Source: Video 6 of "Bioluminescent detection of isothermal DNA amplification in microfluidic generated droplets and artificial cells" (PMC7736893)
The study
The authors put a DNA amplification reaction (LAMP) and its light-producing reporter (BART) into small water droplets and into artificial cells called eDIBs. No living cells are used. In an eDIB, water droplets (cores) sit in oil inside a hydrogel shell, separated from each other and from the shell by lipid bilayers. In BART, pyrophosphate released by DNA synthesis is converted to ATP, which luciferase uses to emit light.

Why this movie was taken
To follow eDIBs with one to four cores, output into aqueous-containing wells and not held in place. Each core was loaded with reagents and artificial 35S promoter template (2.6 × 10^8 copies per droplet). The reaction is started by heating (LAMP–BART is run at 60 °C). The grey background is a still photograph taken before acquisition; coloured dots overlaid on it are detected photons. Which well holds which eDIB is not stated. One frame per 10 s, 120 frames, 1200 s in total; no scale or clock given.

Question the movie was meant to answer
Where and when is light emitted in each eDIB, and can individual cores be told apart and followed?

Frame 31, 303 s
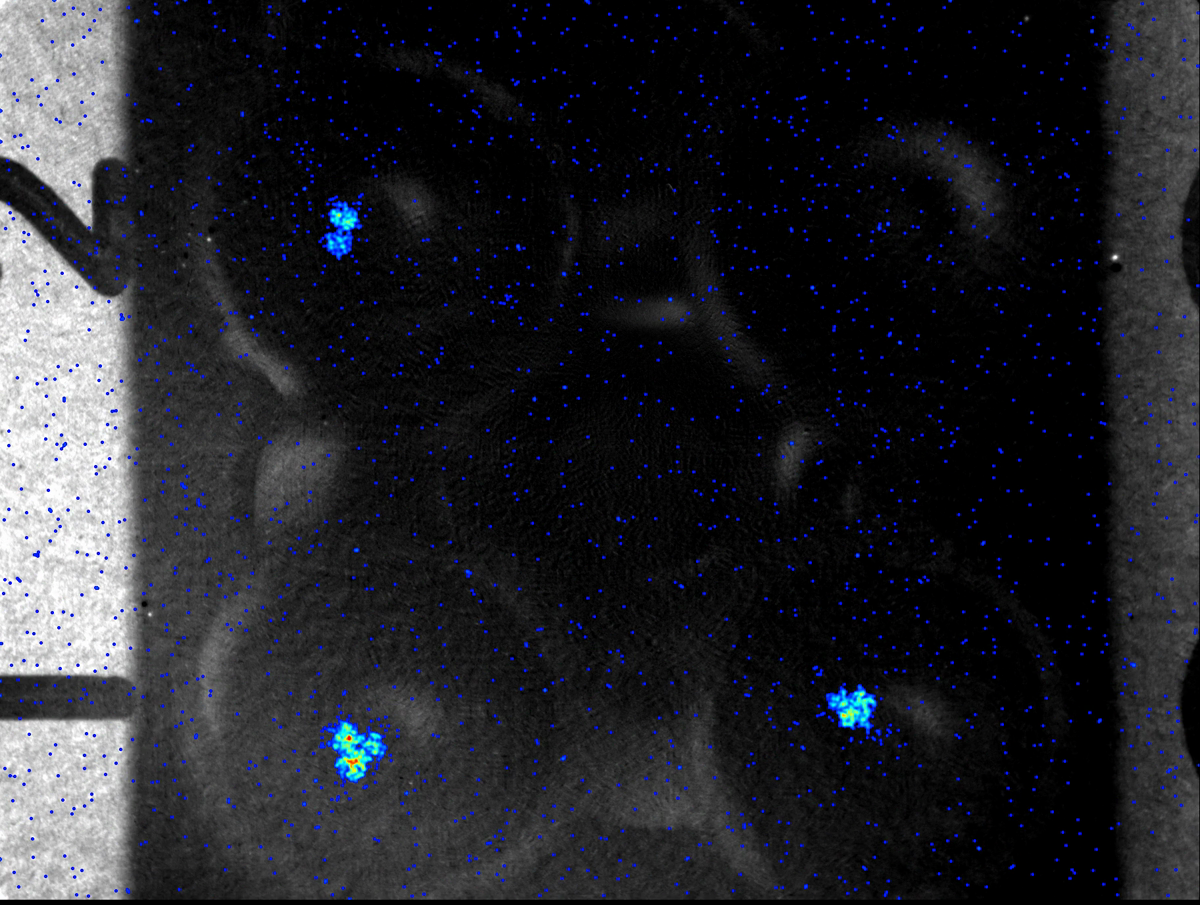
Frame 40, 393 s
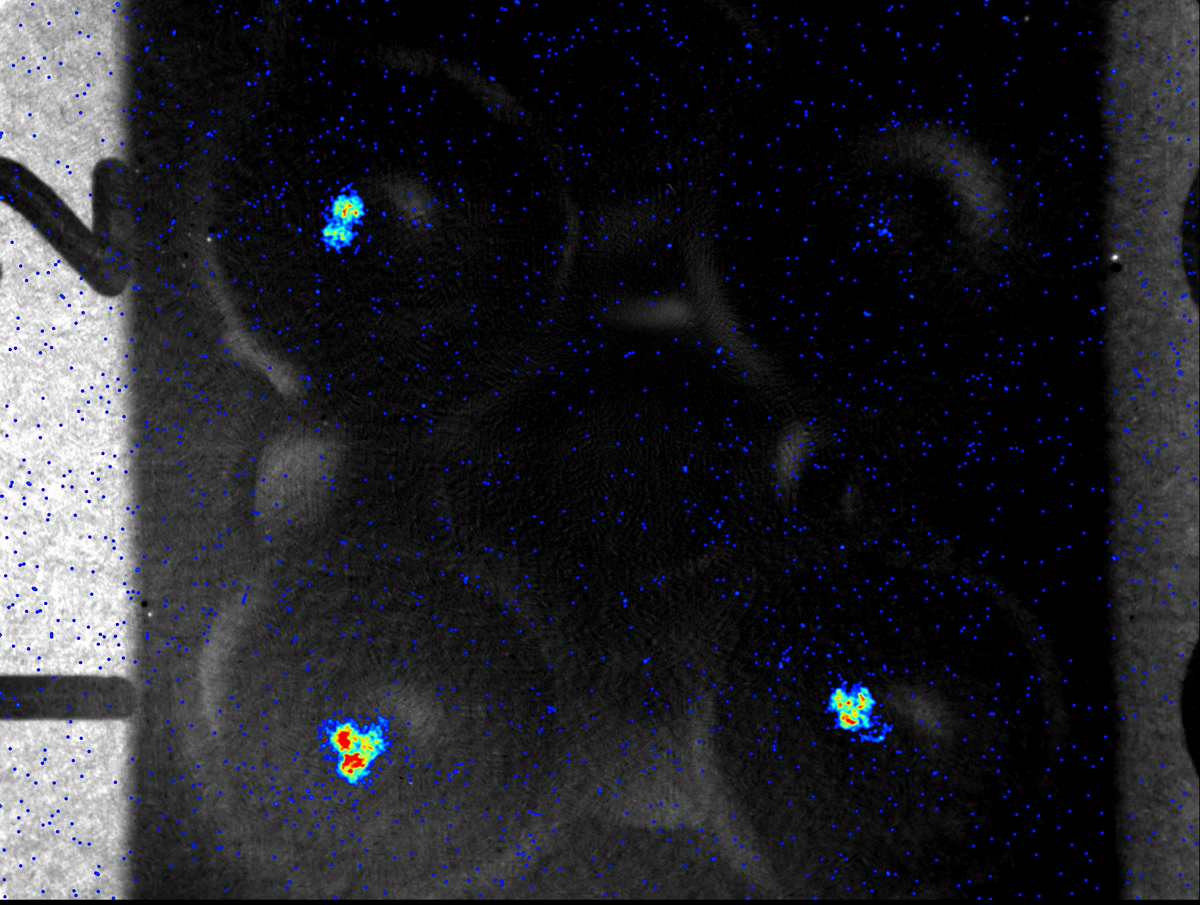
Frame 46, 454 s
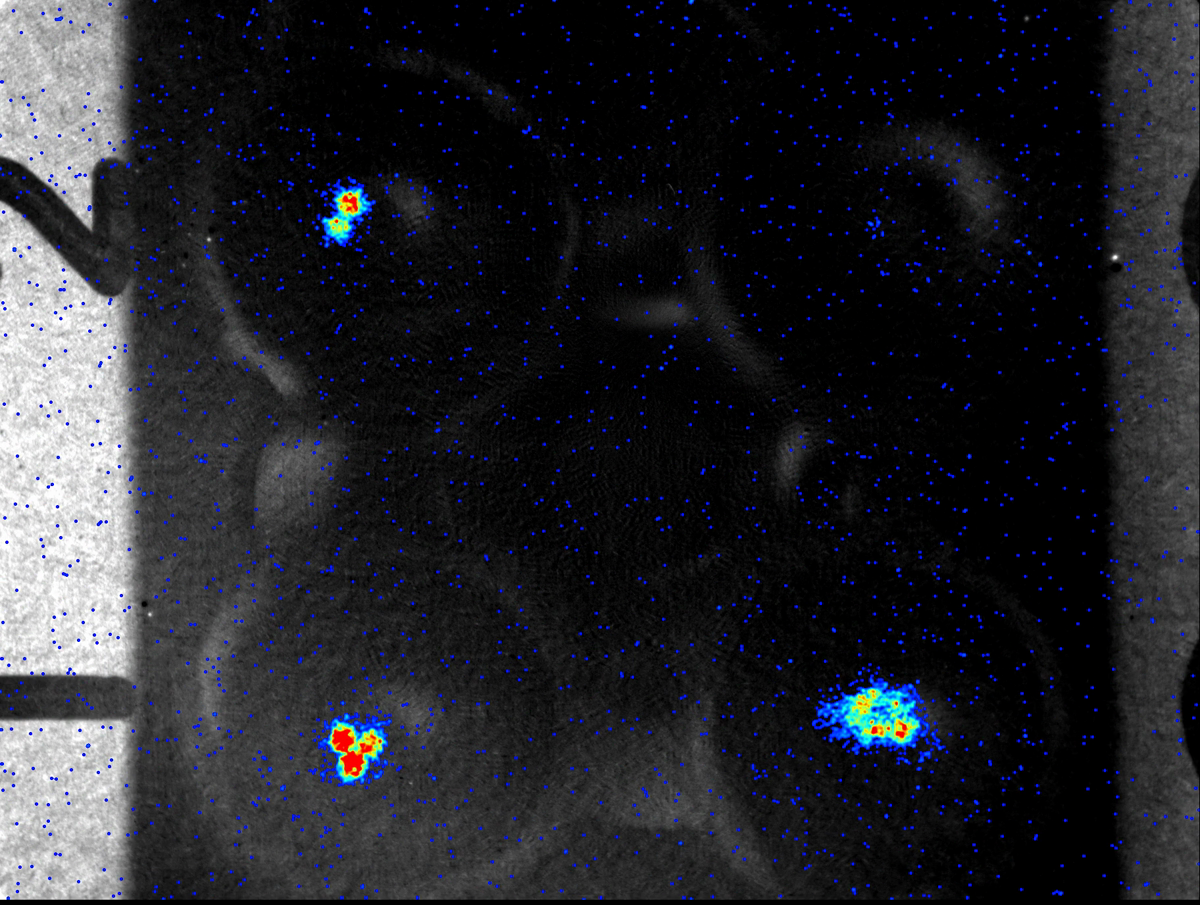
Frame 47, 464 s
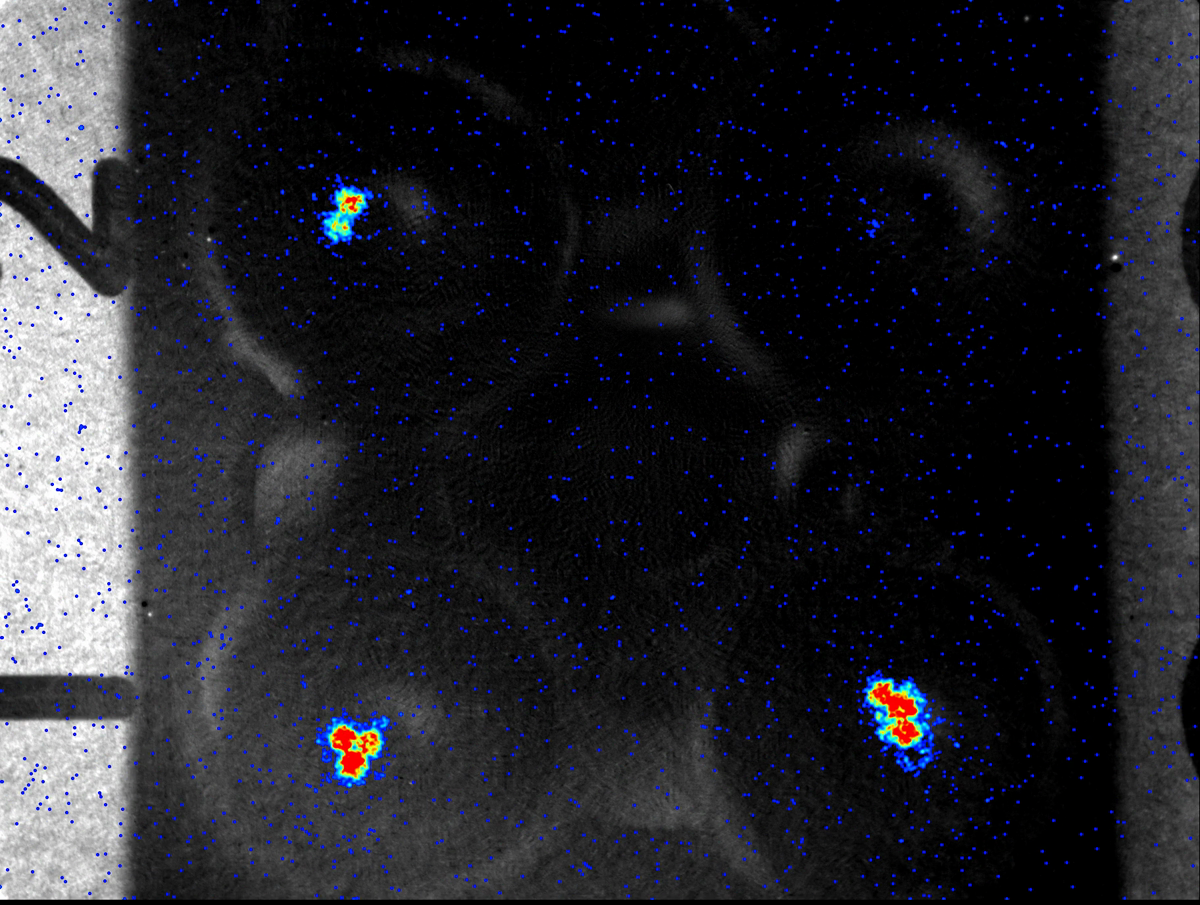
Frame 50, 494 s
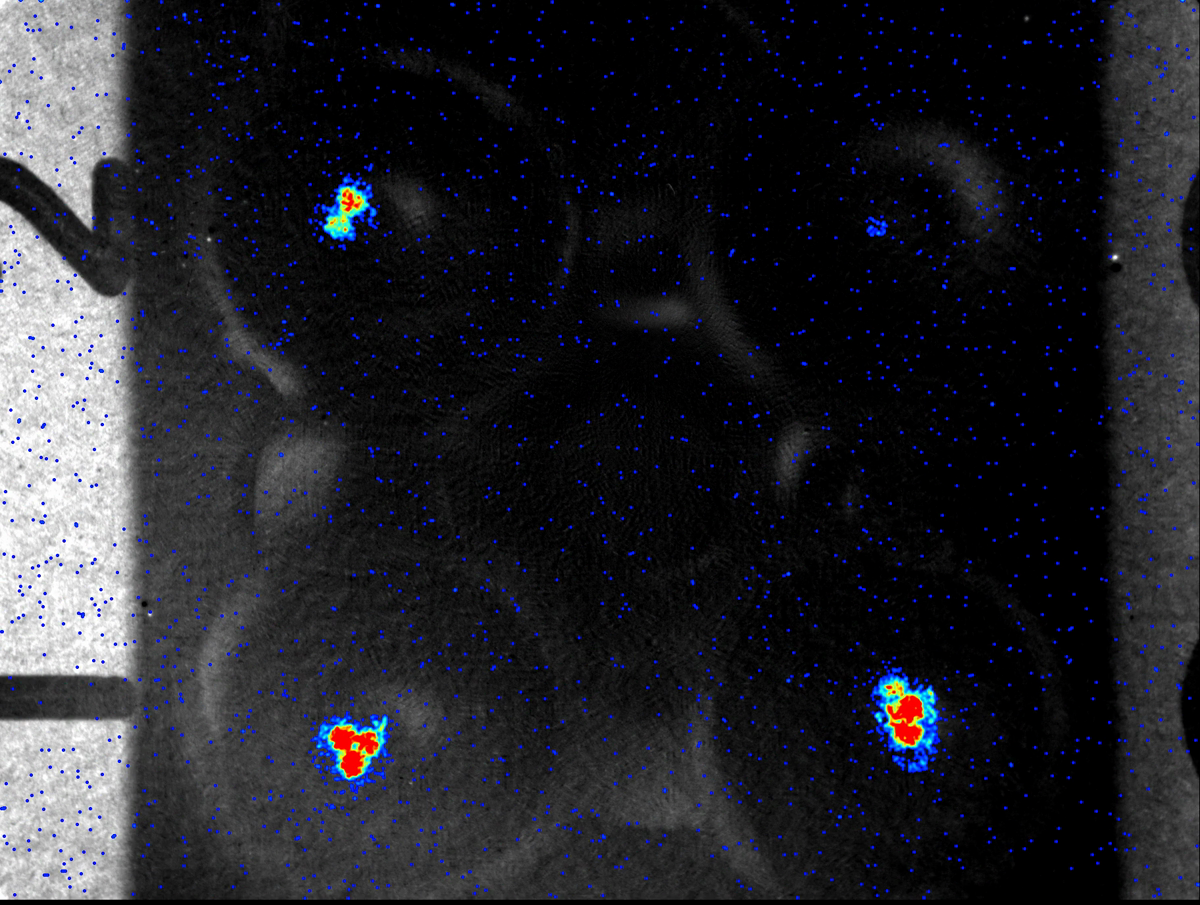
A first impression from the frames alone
Cores sharing one shell run the same reaction on clearly different clocks. Seen: in the lower-left eDIB the two left-hand cores lead, then collapse from about 565 s, while the right-hand core stays bright until about 676 s. In the upper-left eDIB the upper core collapses after 645 s and the lower one mainly between 837 and 857 s. Both clusters hold their position and order, so optics is a weak explanation for first-up, first-down twice. Known: the background gives equal template doses, and bulk BART peak time depends little on volume (cited in the notes). Inference: each core keeps its own kinetics behind its bilayers, and something other than nominal copy number sets the time, such as uneven enzyme or primer loading, local temperature, wall adsorption, or oil and lipid taking up reagents. A spread this wide at high copy number would limit time-to-peak quantification in eDIBs.

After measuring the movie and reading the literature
Neighbouring cores in one shell peak minutes apart
In two artificial cells, one of the tiny DNA-copying droplets sharing a shell lit up and went dark up to about three minutes after its neighbours, a real delay that the source paper already plots and reports core by core.

The question was whether water cores sharing one oil pocket and one hydrogel shell run the same DNA amplification reaction at different times. In 2 of 2 eDIBs whose cores could be followed, one core is late; by pairs, 3 of 4 are asynchronous and 1 of 4 is not. The cause was not tested by any measurement available.

In the two-core eDIB the upper core brightens first (373 s against 494 s at half display level) and goes dark first (666 s against 847 s). In the three-core eDIB the left and bottom cores rise at 303-323 s and fall together at 585 s; the right core rises at 393 s and falls at 686 s. The result survives several thresholds and a measurement that uses only the side of each core facing away from its neighbours. Colour saturation hides the movie's peaks, but the paper's photon counts show them apart.

This is already published. Figure 6 plots these cores, and the text lists 12.8 and 10.2 min, and 10.4, 9.0 and 9.0 min. The authors call each core an individual assay unit and offer uneven heating or lipid-interface interactions for eDIB variability.

Some evidence limits the reading. Two of the three cores in one shell are nearly identical. After the four-core eDIB jumps at frame 46 its cores cannot be matched, and its two bright blobs then fade together. A slower reaction, seen as a growing lag, is clear in only one of the two late cores; in the other the lag stays near 76-96 s in the movie and is mixed in the published curve. The three-core late core also looks slightly smaller and dimmer, so a volume effect is not excluded there.

Free droplets in tubing peak together, 13 of 13, and 7 intact eDIBs in Video 5 spread over about 220 s. Target, oil and confinement differ, so this comparison cannot name the cause. Random loading is negligible at 2.6 x 10^8 copies, and LAMP timing scatter rises at low copy. Polymerase adsorption at an oil-water interface slows droplet LAMP, which makes interface loss plausible but unproven here.

The reader's observation is right. Independent kinetics per core is well supported for these five cores; that the bilayers are what keep them apart, and the listed causes, are untested. The limit on quantification is a fair inference from very few cores. Incidentally, the Discussion's 16.28 min mean should be 10.28 by the paper's own values (arithmetic). A confirmed, already reported result.

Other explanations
1. Display saturation (<2%). For: maxima are clipped. Against: sub-saturation rises and falls differ, and photon counts peak apart.

2. Optics: hiding, tilt, focus (about 3%). For: unconstrained eDIBs drift, and the four-core one jumps and brightens at frame 46. Against, for these two clusters: order kept, and the late core stays bright while its neighbours fall.

3. Light bleed between cores (<2% as cause). The outward-half test keeps the order at seven thresholds.

4. Poisson loading or random molecular start (<2%). At 2.6e8 copies the spread is negligible (statistics); timing scatter rises as copy number falls, and single-molecule LAMP delays are mostly in initiation.

5. Unequal volume (about 10%, contributor). For: within the three-core eDIB the late core has the smallest apparent half-width, 11.2 px against 12.7 and 13.2, and the lowest count peak, about 22,000 against 25,000-27,000. Against: two-core half-widths are 11.8 and 11.7 px and the late core peaks slightly higher; one solution gives equal concentrations.

6. Uneven mixing of enzyme, primer or template (about 20%). Untested; tubing droplets are uniform.

7. Exchange between cores (about 3%). The one synchronous pair would allow it; the late core in each shell argues against strong exchange.

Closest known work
Nearest: PMC7736893 (source, opened). Same cores, same asynchrony, plotted and tabulated, similar causes proposed. Left as new: only the lag growth in one late core, already implicit in its curve.

PMC11235653 (opened, passages): droplet RT-LAMP slows in small droplets through polymerase adsorption at the oil-water interface. Supports a candidate cause; no bilayers, low copy, compares sizes and not neighbours.

PMC7144905 (opened, passages): single-molecule digital LAMP partitions differ in time to positive, mostly by initiation delay, with some rate variability. Low copy, no eDIBs.

PMC6976701 (opened, passages): LAMP timing variance rises as copy number falls. Here copy number is high.

PMC5377250 (not opened, abstract only): hydrogel-encapsulated droplet networks; no DNA amplification in the abstract shown.

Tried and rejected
A general 'late cores are slower' claim: narrowed after the outward-half test and the published curves supported it clearly in only 1 of 2 late cores. Four-core eDIB by core: run, but cores could not be matched across the jump at frame 46; automatic peak finding marked 3 blobs before it and mostly 2 after, so it neither confirms nor refutes. Saturation, light bleed, optical hiding and Poisson loading as sole causes: rejected above. Size: two-core equal, three-core late core slightly smaller, proxy weak. First crops cut off the clusters and were not used. A full-frame conversion ran out of memory and was redone on windows. Video 5 cannot resolve cores.

